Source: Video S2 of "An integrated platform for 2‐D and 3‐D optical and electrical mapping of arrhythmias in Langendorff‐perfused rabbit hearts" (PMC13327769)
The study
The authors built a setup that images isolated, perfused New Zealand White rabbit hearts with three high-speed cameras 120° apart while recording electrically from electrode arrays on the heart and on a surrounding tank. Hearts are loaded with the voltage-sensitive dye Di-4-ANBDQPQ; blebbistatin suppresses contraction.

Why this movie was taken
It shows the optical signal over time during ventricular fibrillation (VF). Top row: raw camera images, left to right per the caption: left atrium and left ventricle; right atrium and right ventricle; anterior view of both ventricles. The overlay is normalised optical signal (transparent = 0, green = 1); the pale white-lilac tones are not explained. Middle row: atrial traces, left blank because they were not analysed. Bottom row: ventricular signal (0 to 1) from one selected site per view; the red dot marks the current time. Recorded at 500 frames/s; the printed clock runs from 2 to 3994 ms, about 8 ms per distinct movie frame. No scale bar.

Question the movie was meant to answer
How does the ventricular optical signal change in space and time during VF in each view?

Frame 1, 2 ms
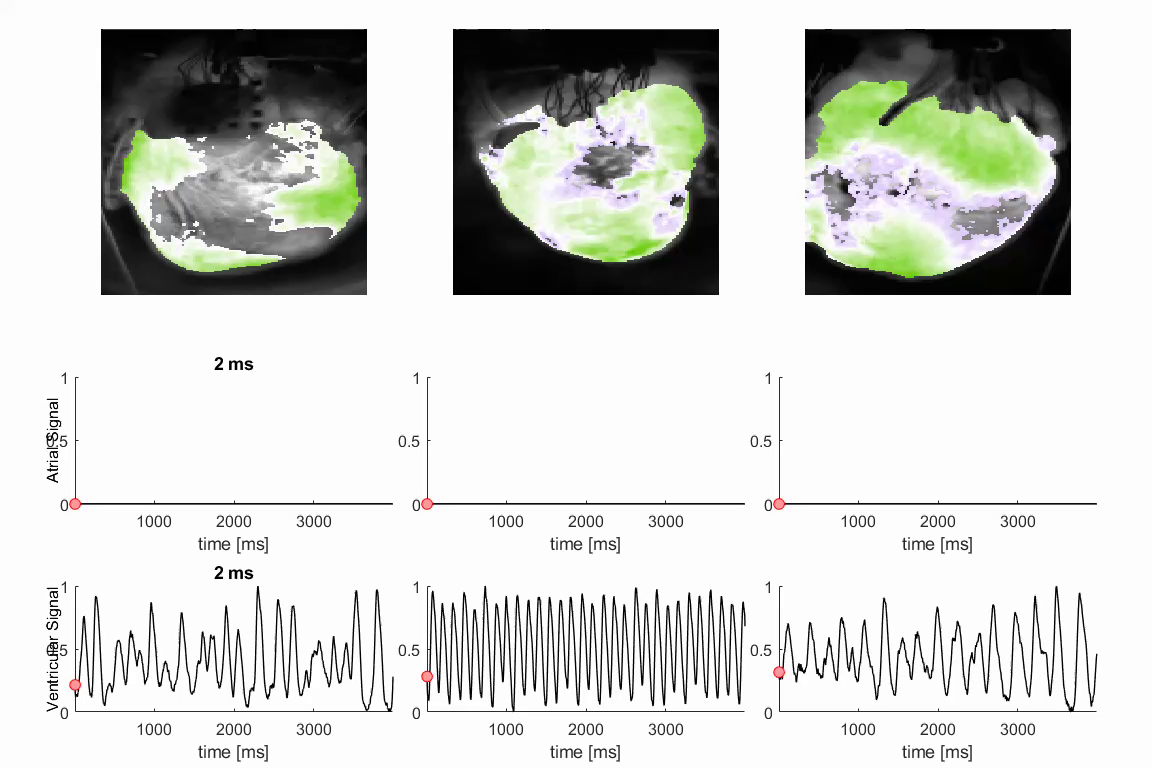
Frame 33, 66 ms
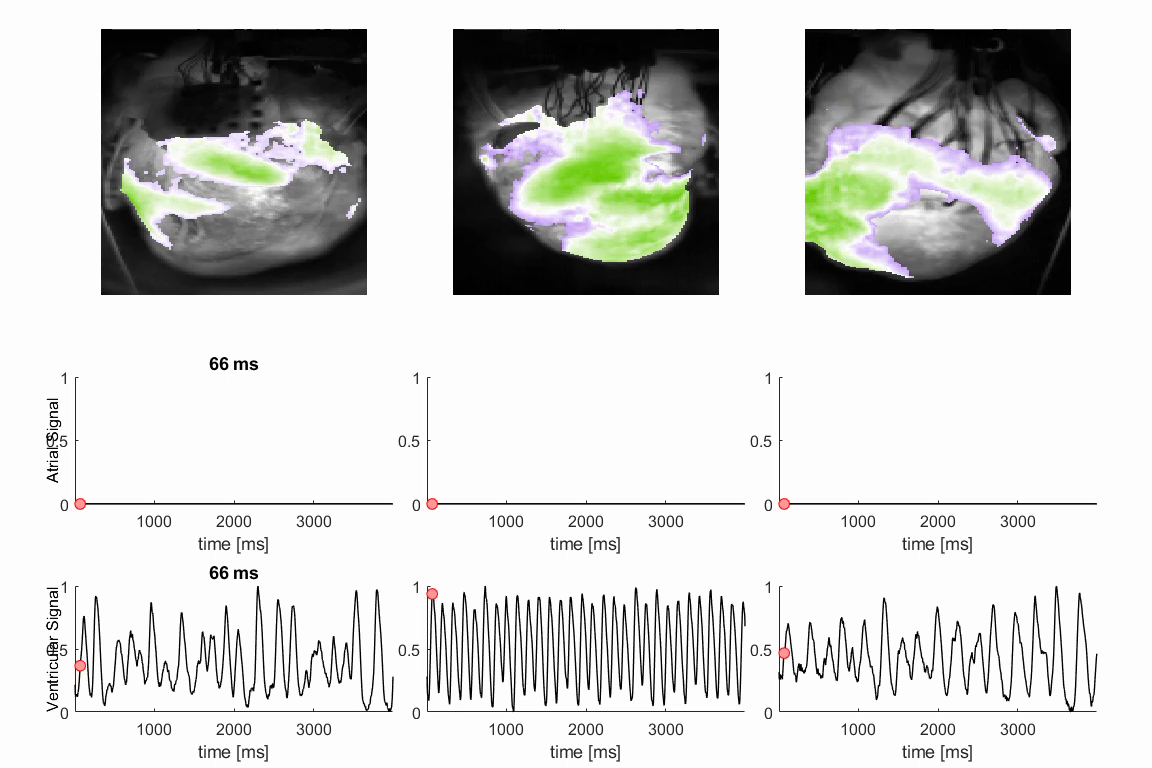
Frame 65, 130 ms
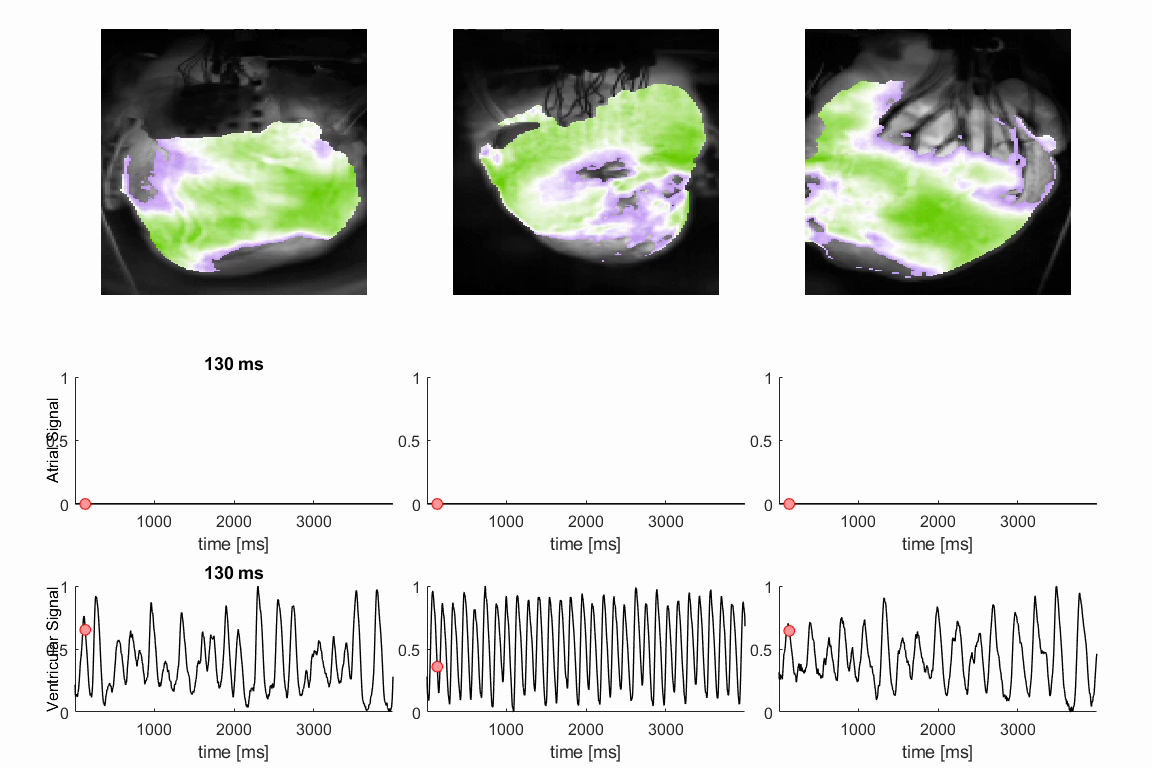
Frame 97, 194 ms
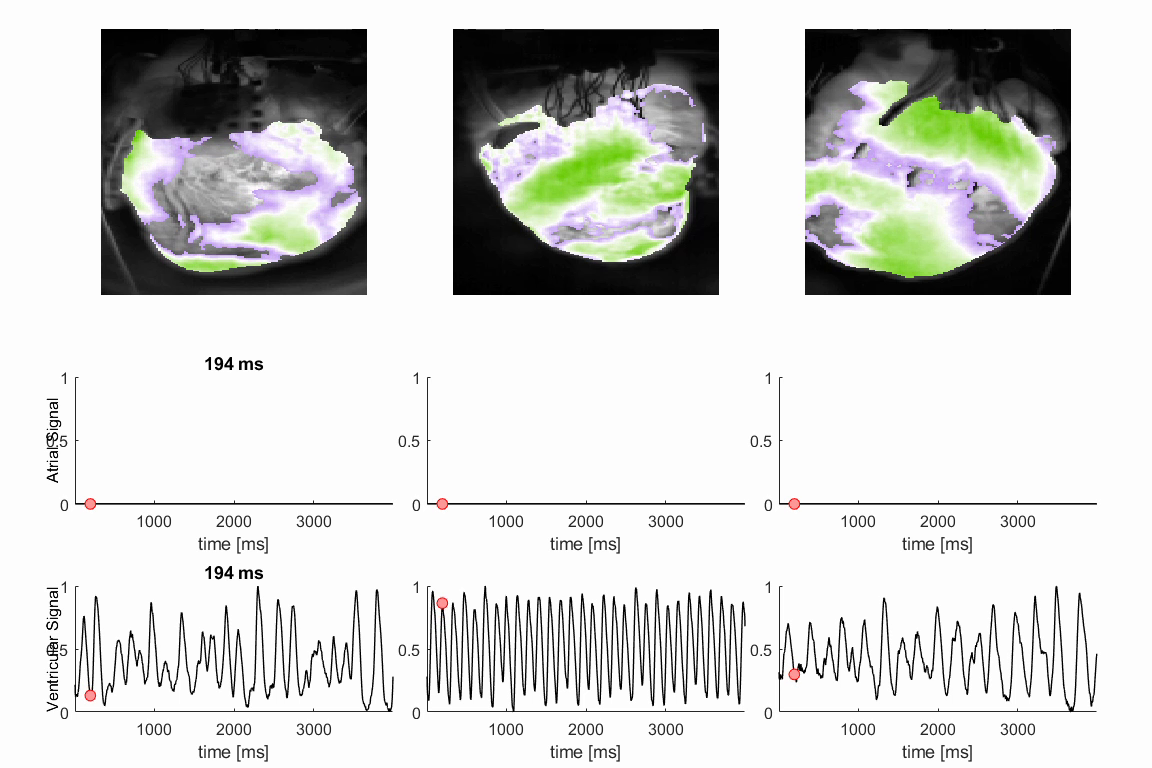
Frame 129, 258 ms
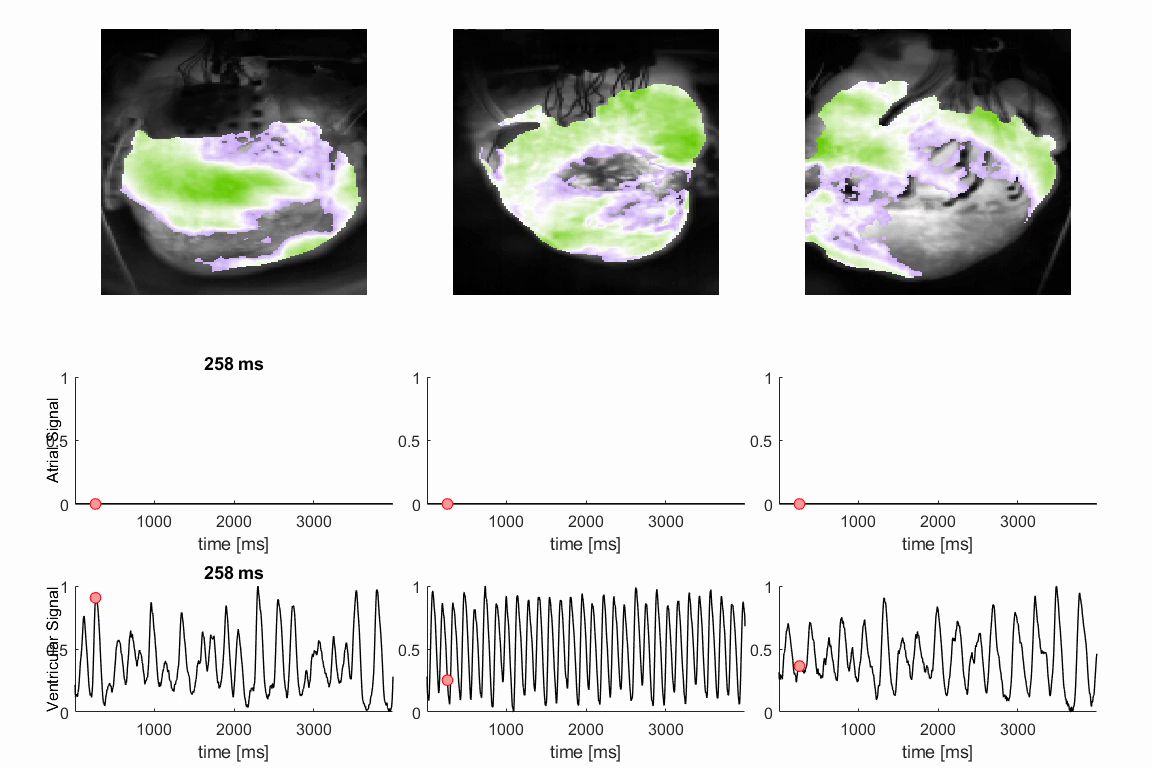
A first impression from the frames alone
One right ventricular circuit turns about every 134 ms for the whole recording inside an otherwise irregular fibrillation. Seen: the same tongue-centre-base-margin-tongue sequence recurs from 138 ms to 3994 ms. The selected site shows about thirty nearly regular large swings, while the other two traces vary in height and spacing. Established: a stable fast re-entrant source with fibrillatory conduction around it is one proposed VF mechanism; wandering multiple wavelets is another. Inference: this VF looks like a local monomorphic tachycardia with broken conduction elsewhere, driven by an anchored circuit. A complete surface loop that lasts for four seconds is unusually clean.

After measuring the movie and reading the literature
A steady electrical whirl inside an irregular fibrillating heart
In one recording of one isolated rabbit heart whose other regions beat irregularly, an electrical wave appeared to circle the same spot on the right ventricle about every 135 ms, in 470 of 470 frames tested over nearly four seconds; whether it drives the rest is not shown.

What could not be tested comes first: the camera surfaces were not joined, depth is unseen, and there is one fibrillation recording from one heart. The test of whether the circuit drives the rest came out against it.

The first reader's observation holds. The printed right ventricular trace has 29 peaks at 134.5±8.3 ms, while the left and anterior traces are three to five times more variable. Around 7.44 Hz dominates three quarters of the right ventricular view, against a median of 4.19 Hz in the other two.

Regularity alone could mean a focus. Re-entry predicts that phase advances one full cycle around a closed path. On a fixed loop through base, margin, tongue and centre it does so in 470 of 470 frames. This survives removing spatial smoothing (470/470) and widening the band (464-466/470); a loop beside the core gives 0/470, and time-shuffled surrogates reach at most 56%. The best loop reaches 45% in the left ventricular view and 32% in sinus rhythm. Tracked strictly as a point, the core has gaps of up to 176 ms. Leg delays sum to 134 ms, and 26 of 28 chained laps take 124-143 ms. The margin leads the tongue in 29 of 29 cycles, so the stated refutation was not met. The tongue nonetheless lights almost at once over about ten pixels, so part of the path may lie below the surface.

The anterior camera sees the margin limb descend and turn the other way, around an opposite singularity in 334 of 470 frames. A figure-of-eight sharing that path is likely but inferred; its return limb is weakly locked.

The interpretation is narrowed. Waves do leave the circuit into the left ventricular edge and anterior tongue, with strong phase locking. But at six of six slow sites, in the apex and left ventricle, upstrokes showed no detectable relation to its phase (p 0.22-0.75, 13-17 events each), and they carry little power at 7.43 Hz. A local tachycardia beside partly independent fibrillation fits better than one driver, though few events limit this. Anchoring is untested.

The paper mentions 'intricate re-entrant patterns'. Figure 4 plots one window and marks an anticlockwise arrow on the anterior right ventricle; Figure 3 has no fibrillating ventricle. Persistence and frequency domains were not found in what I read.

Periodic sources in rabbit fibrillation are long known (cited in PMC4850202; originals unread), and blebbistatin slows and simplifies it (PMC7264405). This is a new case of a known kind.

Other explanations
1. Intramural or septal re-entry, or tongue breakthrough, with a partly passive surface loop (about 12%). For: near-simultaneous tongue strip; slow steps near the margin. Against: continuous margin limb ahead of the tongue in 29/29 cycles, seen in two cameras. Depth cannot be tested here.

2. Focal source or continuing pacing plus a line of block (about 3%). For: jitter below resolution. Against: winding in 470/470 frames with median largest step 0.80 rad. Described pacing is 300 ms trains with an extrastimulus, or 20 Hz AF bursts; VF induction is not described in the passages read.

3. Artefact of decoding, smoothing or filtering (<2%). For: surrogates of a periodic region reach 0.56, so partial winding means little. Against: 470/470 without spatial smoothing, at least 464/470 with the wide band, 0/470 on an off-core loop; threshold timing without the band-pass agrees.

4. Local VT beside partly independent slower fibrillation, rather than one driver with fibrillatory conduction. Compatible with the circuit; favoured over the driver reading by checks, but not proved. Blebbistatin may contribute by slowing and simplifying VF.

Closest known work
Nearest opened: PMC4850202 (by keyword), a review reproducing spiral waves in rabbit VF (Gray 1998). It cites Chen et al. 2000, 'High-frequency periodic sources underlie ventricular fibrillation in the isolated rabbit heart', and Wu et al. 2002, 'Two types of VF in isolated rabbit hearts'. By title these cover the same phenomenon and preparation; the originals were not found in the open search and were not read.

PMC7983010 (opened by keyword): rat VF as a continuum from disorganised to sustained by stable rotational activity; different species and substrate.

PMC7264405 (opened by keyword): rabbit VF 9±2 Hz with blebbistatin, 15±4 Hz without; 6±3 against 11±4 singularities. It offers an ordinary reason for slow, tidy VF.

PMC12672457 (listing only): figure-of-eight termination; not opened.

What is left as new: only this case, namely the position, the 470/470 persistence, the anterior partner, and slow regions without detectable phase relation to the circuit.

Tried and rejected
2:1 block as a full account of the slow domain: rejected (DF 4.1-4.25 Hz at most slow sites, not 3.72). Phase coupling of slow sites to the circuit: none detected at six sites; weak at anterior base (R 0.47, p 0.007), strong only at the LV right edge and anterior tongue. Cycle-to-cycle timing to decide which limb leads: uninformative (lag-1 correlation -0.5 to -0.7, as sampling jitter would give; margin-centre correlation -0.03). Narrow-band (6-9 Hz) anterior winding of 470/470 not used as evidence. No joined surface was built.

